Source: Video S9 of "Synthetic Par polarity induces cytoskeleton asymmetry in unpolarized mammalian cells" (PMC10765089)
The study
The authors use designed two-component protein arrays to cluster a chosen protein at the surface of cultured cells that are normally unpolarized. When cells round up, the arrays gather into a cortical cap. They use this to study the polarity proteins Par3, Par6 and aPKC.

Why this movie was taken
It belongs to a set of division movies with different proteins in the cap, including a GFP-only control. Here mouse NIH/3T3 fibroblasts stably express GFP-Par6 and a transmembrane anti-GFP nanobody construct. Arrays (B(c)-GFP, then A(d)) were assembled on the surface; cells were held in mitosis with nocodazole, then released and filmed live by spinning disk confocal microscopy, probably shown as maximum projections. Single panel; the red-to-white colour is GFP intensity (GFP-Par6 and the array's own GFP). An arrow label marks the synthetic GFP-Par6 cap. White outlines drawn by the authors mark the cell. The clock starts at 00:00 and reads 28:20 at the end, presumably min:s. Scale bar length is not stated for the movie.

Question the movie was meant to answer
How does the cell divide relative to the cap, and where does the cap material go?

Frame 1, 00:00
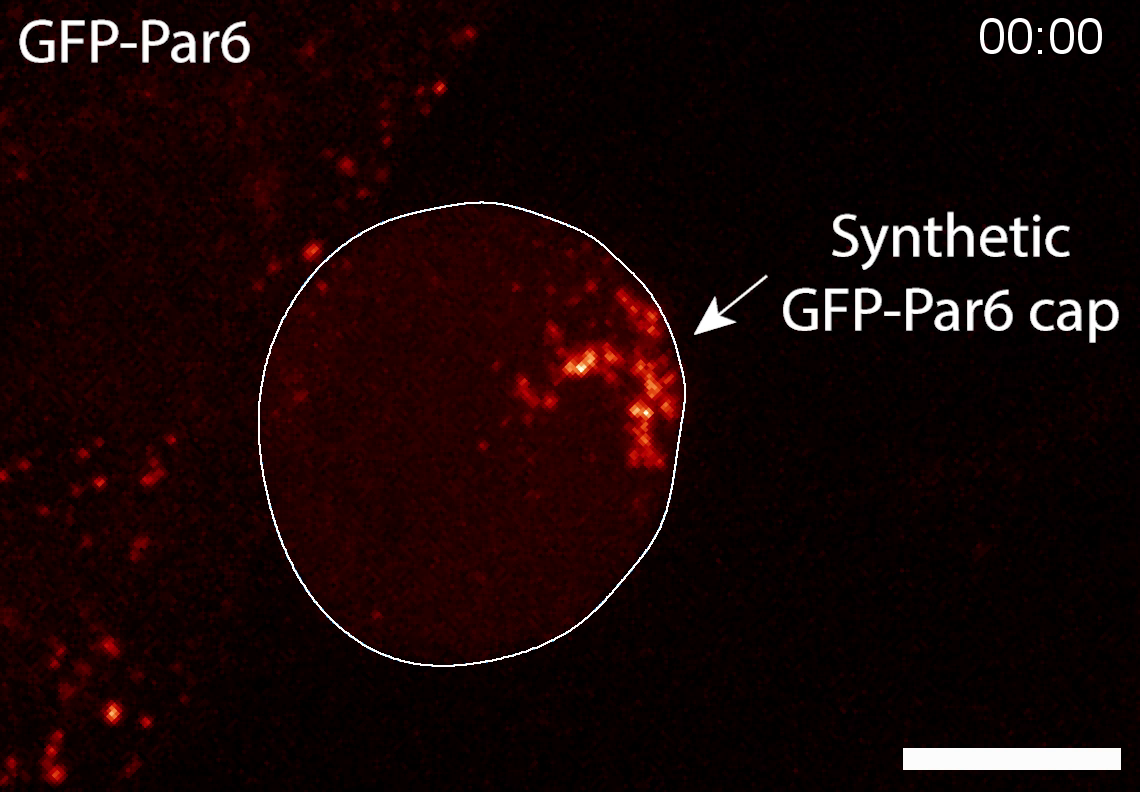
This NIH/3T3 fibroblast has been given an artificial polarity axis and is now rounded for mitosis, with no furrow yet. Par6 is an adaptor that binds aPKC, Cdc42 and Par3. In asymmetrically dividing cells such as worm zygotes and fly neuroblasts, these proteins form a cortical domain that helps orient the spindle and segregate fate determinants. Unpolarized fibroblasts normally have no such domain. Here arrays assembled outside the cell cluster the transmembrane nanobody, which presumably also holds GFP-Par6 on its cytoplasmic side.

The clusters have gathered on one side of the cell as a patchy arc of bright foci, leaving most of the remaining surface nearly bare. Because the array carries GFP too, these foci cannot by themselves show how much Par6 is recruited. The faint, even signal through the cell body is probably unclustered GFP-Par6 in the cytoplasm. Neighbouring cells, probably spread and in interphase, carry scattered puncta without a cap, consistent with rounding driving the gathering.

Spindle and chromosomes are unlabelled, so the exact mitotic stage is unknown; after nocodazole release, the cell must rebuild its spindle. The test is whether it divides across the cap axis, giving the cap to one daughter, or cuts through the cap and shares it.

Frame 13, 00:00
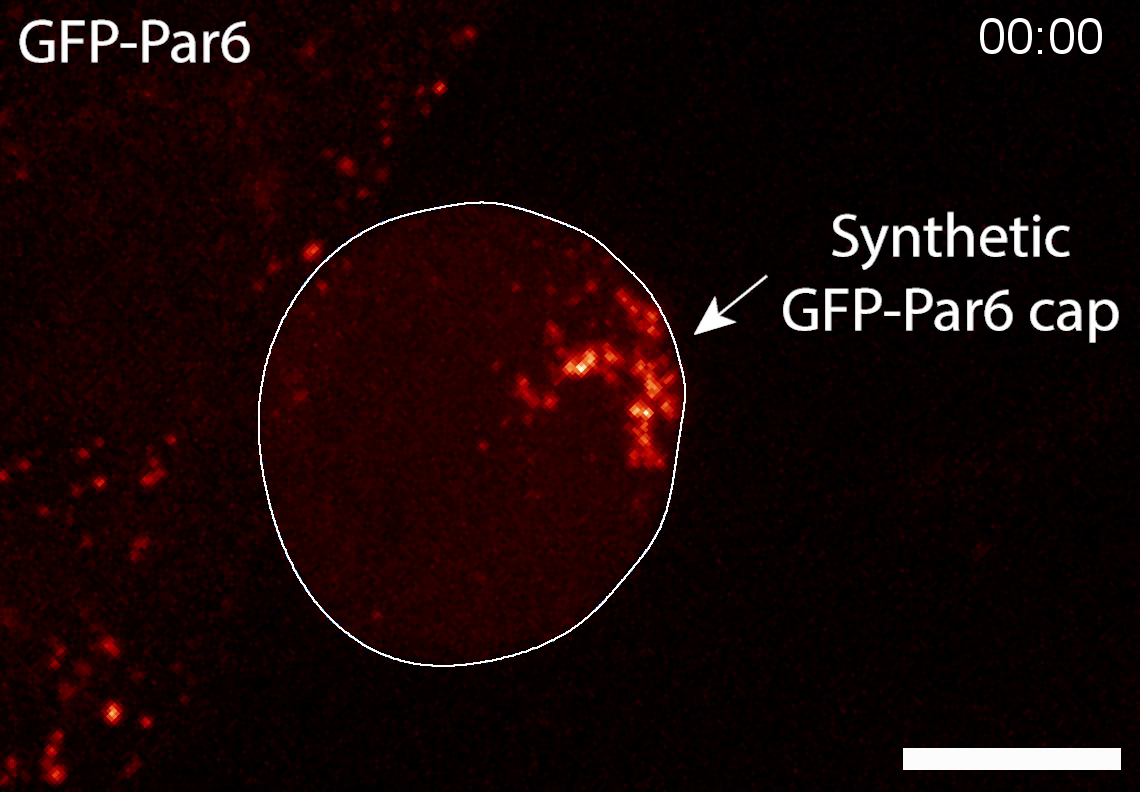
The cell has not moved on in division: the clock still reads 00:00, and the same time point is being held so the labelled cap can be seen. Every focus in the cap, and every punctum on the neighbouring cells, sits exactly where it did, so this stillness says nothing about how stable the cap is or how firmly the cortex holds it. No biological time has passed.

The starting state therefore stands as the reference: a rounded, unfurrowed fibroblast whose GFP-Par6 and array clusters lie on one side. What matters once the clock runs is whether the cap stays together or drifts along the cortex, and where the cell elongates and furrows relative to it.

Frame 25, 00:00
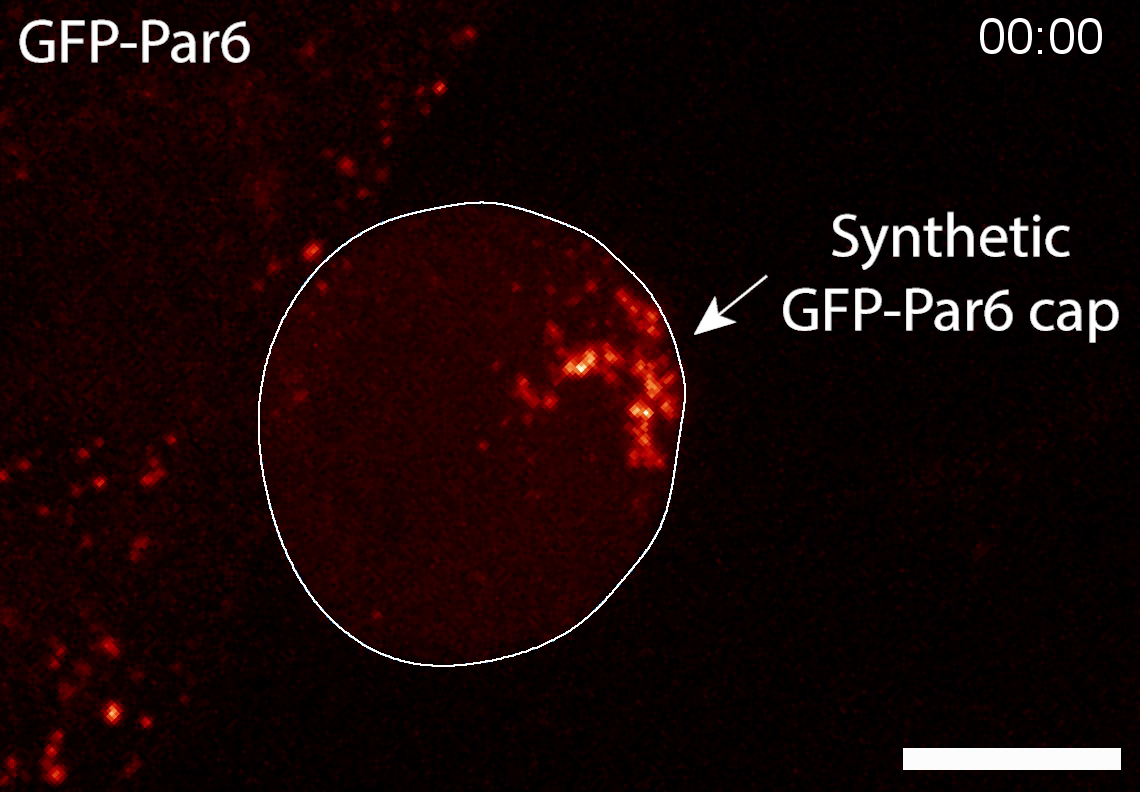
The fibroblast is still at its starting state: the clock remains at 00:00 and the same moment is being held, so the rounded, unfurrowed cell and its one-sided GFP-Par6 and array cap are unchanged because no biological time has passed. This adds no evidence about whether the cap is stable, whether it has any hold on the spindle, or how far the cell has progressed toward anaphase.

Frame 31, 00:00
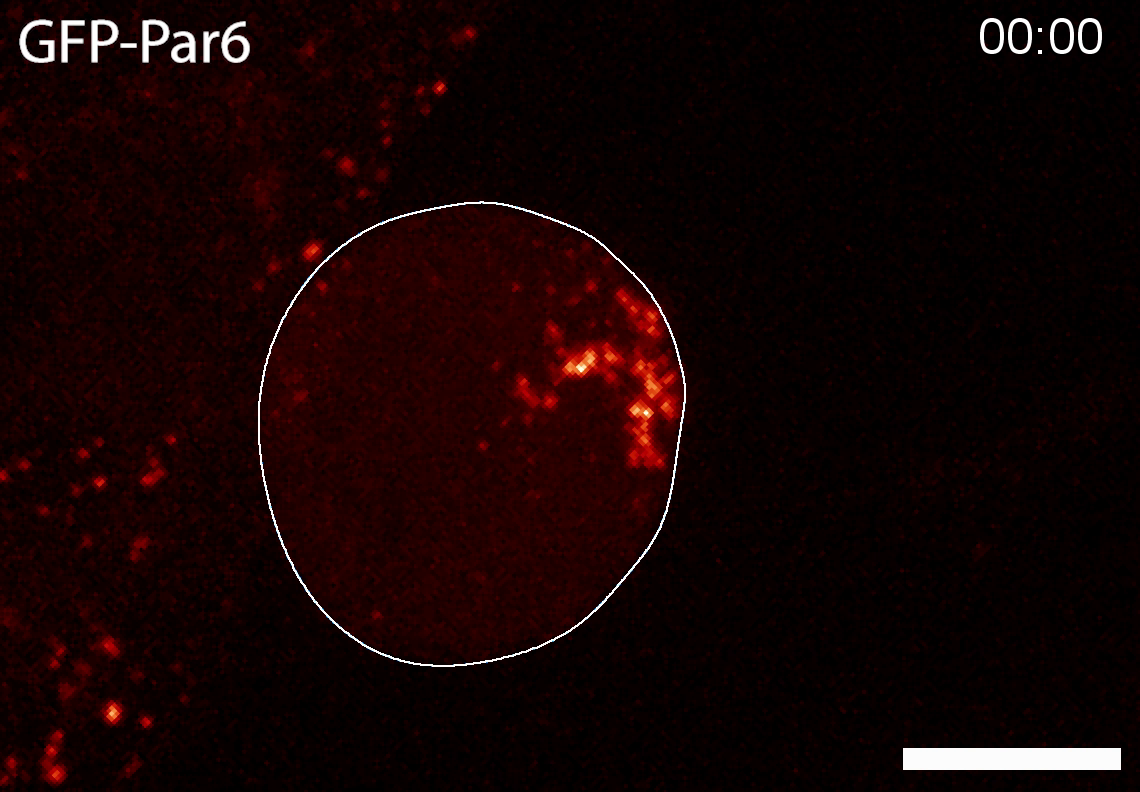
The fibroblast is still at its starting moment: the clock reads 00:00, and the outline, the capped foci and the neighbours' puncta are all unchanged. Only the authors' label has gone, so no biological time has passed and nothing new is learned about cap stability or progress toward anaphase.

One point about the reference state matters for what follows. The GFP-Par6 and array cluster runs from the cell margin well in over the cell body. If this is a maximum projection, those inner foci probably sit on the upper or lower cortex rather than inside the cytoplasm, although internalized array could look the same. The cap would then be a patch wrapping over one shoulder of the rounded cell, and its axis may be tilted relative to the imaging plane.

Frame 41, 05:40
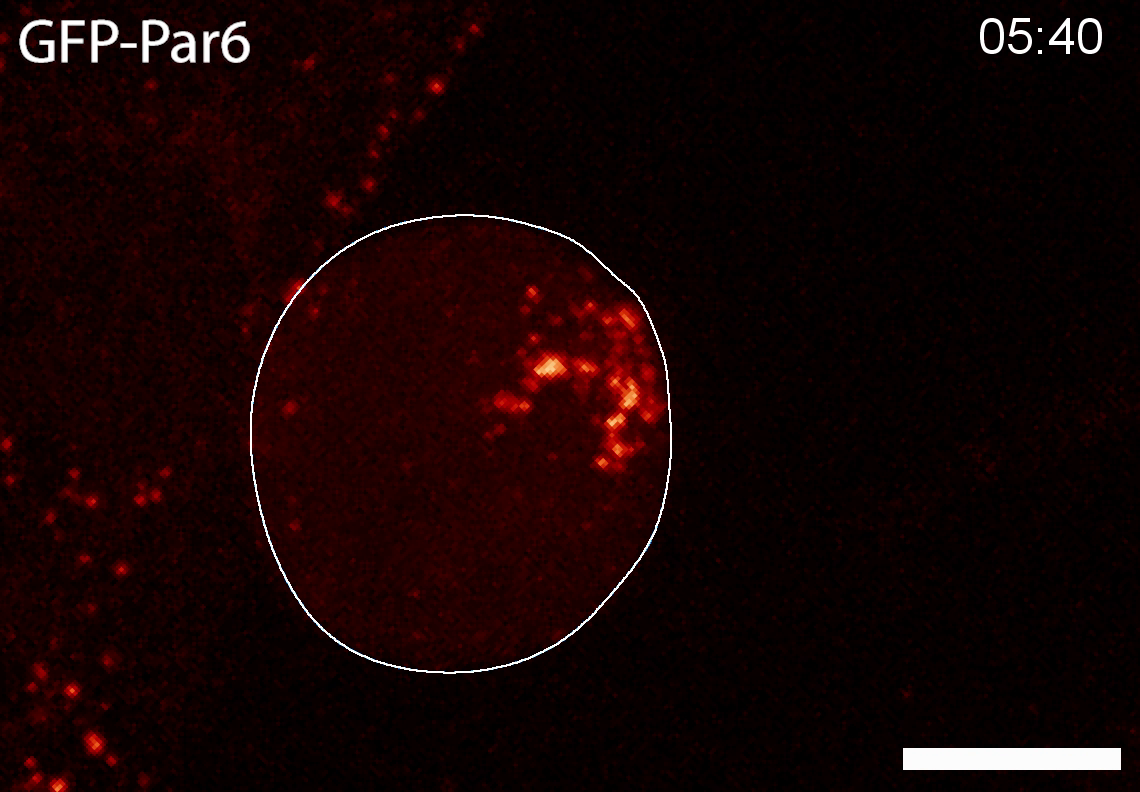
The fibroblast is still rounded and has not begun to divide: over 5 min 40 s it neither elongates nor furrows, so it is probably still before anaphase, assembling its spindle or aligning its chromosomes.

Its GFP-Par6 and array cap holds together through this time. The same arc of foci is recognizable on the same side, with only small rearrangements, and most of the remaining cortex carries just a few weak puncta. The clusters therefore neither disperse around the cortex nor visibly break up, as expected if large, crosslinked assemblies diffuse slowly in the membrane.

The arc has shifted slightly inward from the cell margin, largely as a unit and by more than the cell itself moved. A small roll of the rounded cell, or slow movement of the cortex carrying the cap, could explain this, and nothing here separates the two. Whether the cap influences the still-unseen spindle remains open until the cell elongates.

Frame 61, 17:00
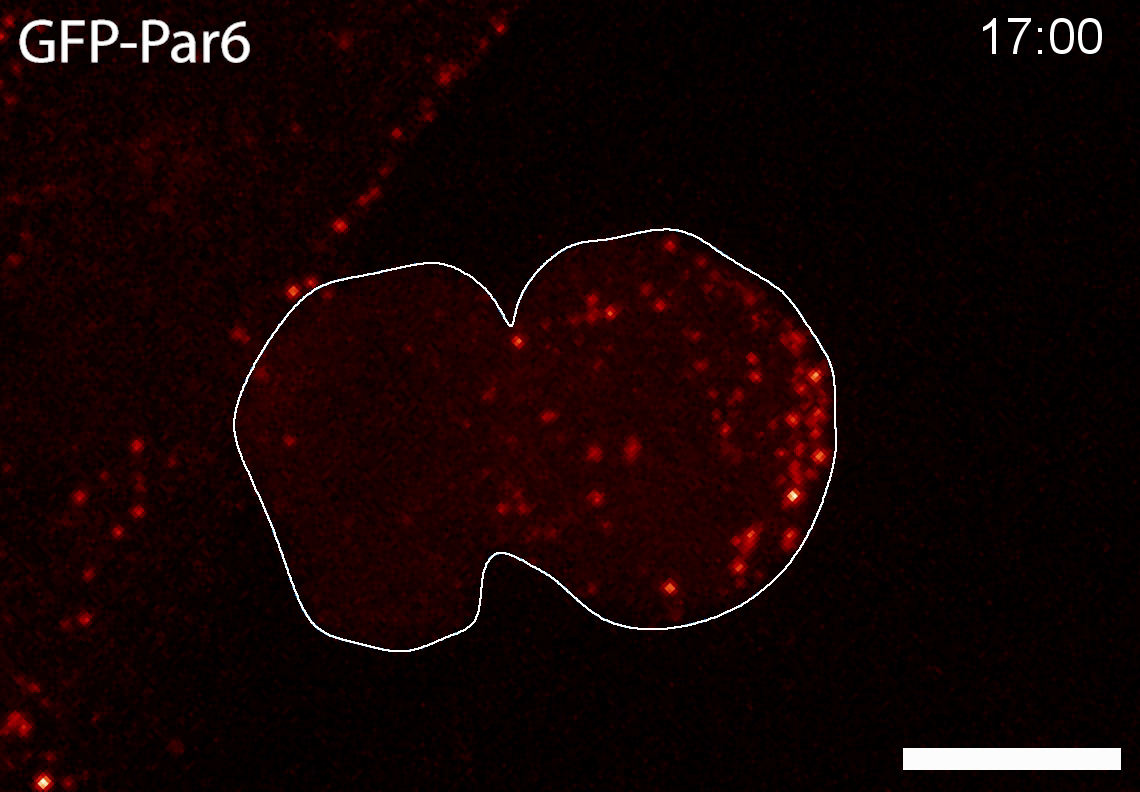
The fibroblast has entered anaphase and is now in cytokinesis, dividing so that most of the cap goes to one daughter. It was still unfurrowed at 11:20, with the cap still compact. By 17:00 it has elongated and furrowed from both sides, narrowing to a little over half the width of its lobes, presumably through an actomyosin ring placed by the anaphase spindle.

The furrow lies across the cap axis: GFP-Par6 and array foci line the far pole of one daughter, while the other carries only a few weak puncta. At 11:20 the cap centre still lay about 25° off what became the division axis; now it lies within about 10° of it. So the cap or the whole cell turned as division began, and the final alignment cannot be read simply as a spindle swinging toward a fixed cap. One cell cannot show that Par6 caused it either. The capped daughter is about 30% larger in outline, which is not a volume measurement.

The cap itself has loosened from a compact arc into separate foci, spread about twice as widely relative to cell size, some lying near the furrow. Polar cortex loses actomyosin in anaphase in other cells (PMC8490981), so polar expansion probably spread them, and cortical flow may have carried some inward. The array therefore remains on one side without staying a rigid patch.

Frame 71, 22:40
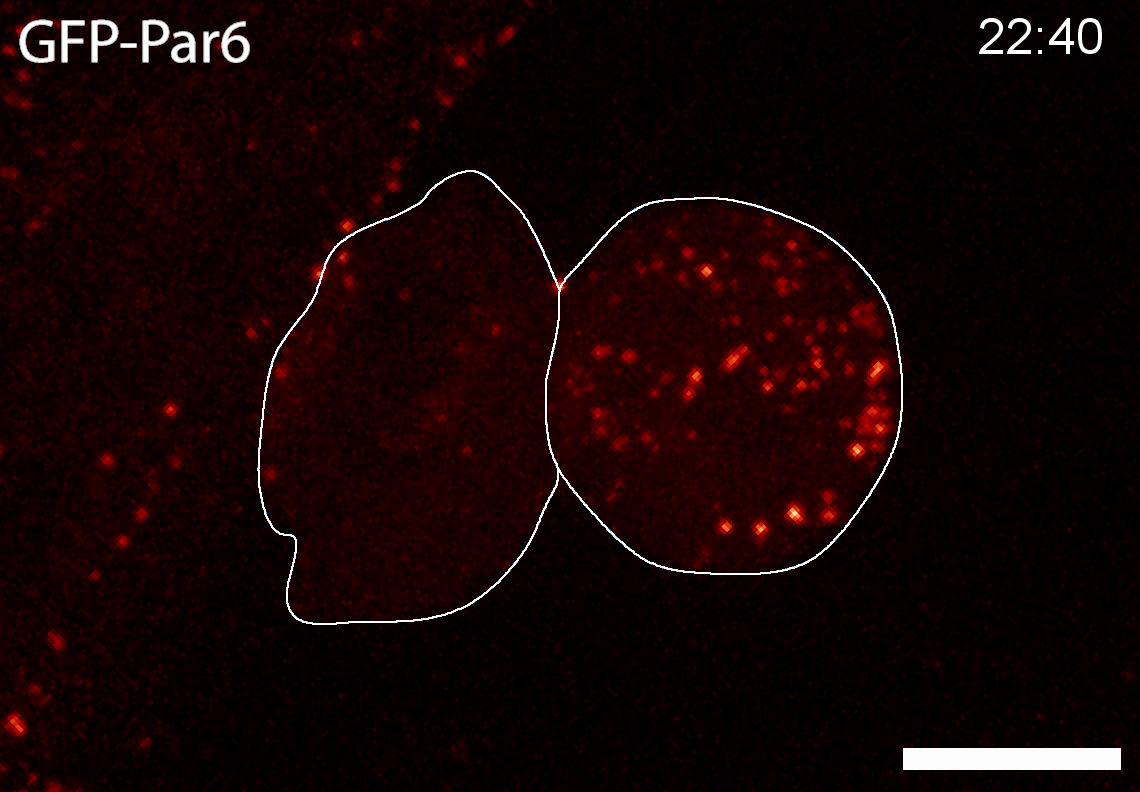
The fibroblast has essentially finished furrowing: the ring has closed between two daughters that now press together, and nearly all the GFP-Par6 and array clusters are in one of them. A thin intercellular bridge probably still joins them, since abscission usually comes much later, but the bridge is unlabelled.

The foci near the furrow at 17:00 were already mostly on the capped side, and foci still lie just inside the capped daughter, with one bright focus at the cleft; individual foci cannot be followed across a gap this long. The furrow therefore closed mainly on the far side of the scattered material. The other daughter holds only weak puncta, and brighter ones along its outer edge may belong to the neighbouring cell.

Within its daughter the cap keeps loosening: some foci remain at the far pole, but many are spread across the cell. Cortical relaxation could spread them, and some could be endocytosed; a projection cannot tell. The daughters' outlines are now nearly equal, because the uncapped one has grown by about a quarter while the capped one has not changed. The uncapped daughter is also longer and less round, so it is probably flattening and starting to respread. Equal outlines therefore neither confirm nor rule out a difference in volume at the furrow.

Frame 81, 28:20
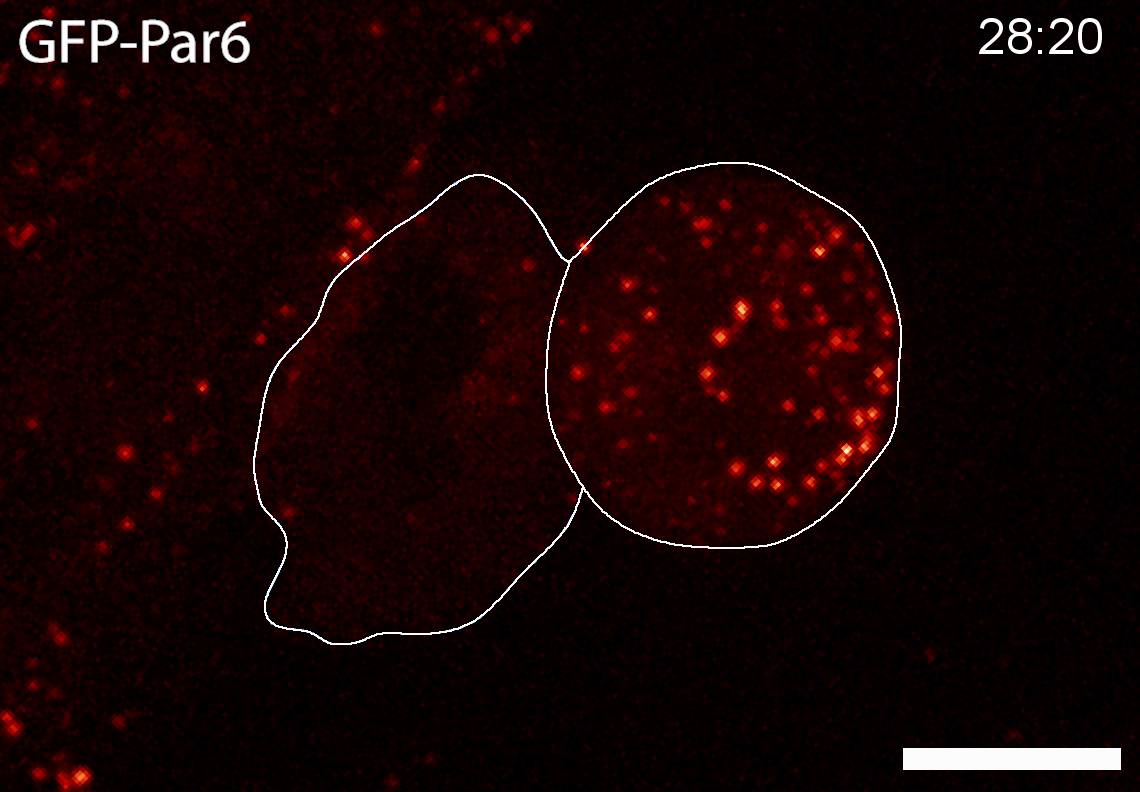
The division ends with a clear inheritance bias: one daughter keeps nearly all the GFP-Par6 and array clusters, and its sister holds only a few weak puncta. The closed furrow now separates their surfaces, so the clusters show no sign of re-equalizing. The focus at the cleft now sits on the capped daughter's side. The brighter puncta beside the sister's outer edge now lie mostly outside its outline, supporting their assignment to the neighbouring cell.

The sister has changed most. A region dark in diffuse GFP-Par6 has appeared inside it, brighter along both sides. This is probably its reforming nucleus excluding GFP-Par6, as expected on mitotic exit, though local thinning of a flattening cell would look similar and no DNA marker decides. It is also more irregular and lobed, consistent with early respreading, while the capped daughter stays round. Whether Par6 delays spreading is only a guess.

Within the capped daughter, foci are still scattered, but those at the far pole form a more continuous arc and the overall spread is unchanged, so the loosening has not continued. More foci are bright than before, probably because clusters came into better focus as the cortex moved or the cell rolled; some may be endocytosed.

The cell thus divided across the cap axis. In the study's GFP-only movie the furrow instead cut through the cap and both daughters received foci, but one example of each cannot settle what Par6 adds.

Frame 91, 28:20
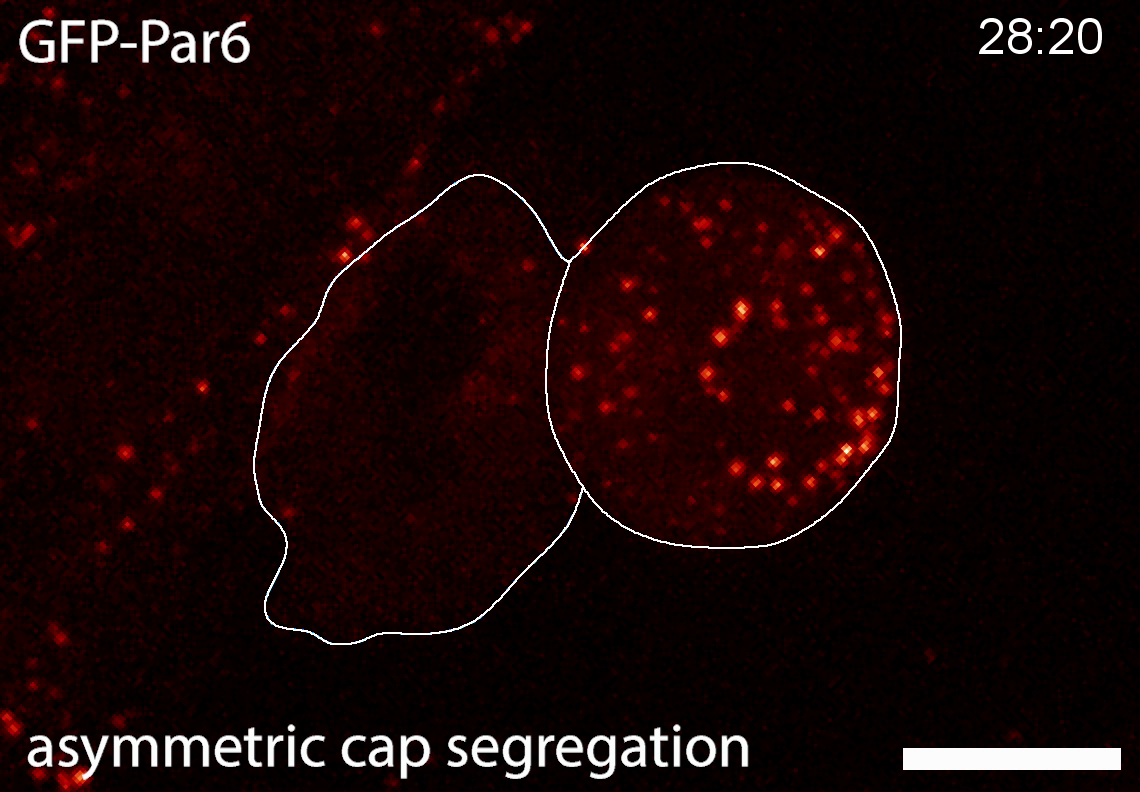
The two daughters have not changed: the clock still reads 28:20, and every focus and both outlines are exactly where they were, so no biological time has passed. The authors have only added their verdict, "asymmetric cap segregation".

That verdict fits what this cell did, provided it is read as a statement about where the clusters went. One daughter received nearly all the GFP-Par6 and array foci, while diffuse signal, probably unclustered GFP-Par6, remains faintly visible in both. Because the array carries its own GFP, the foci show inheritance of the synthetic cap more directly than inheritance of Par6 itself. Nor does the label mean that the daughters differ in fate or size, since neither was measured here. Whether clustered Par6 steered the unseen spindle, or the furrow happened to fall across the cap axis, still depends on comparing many divisions with the GFP-only control.

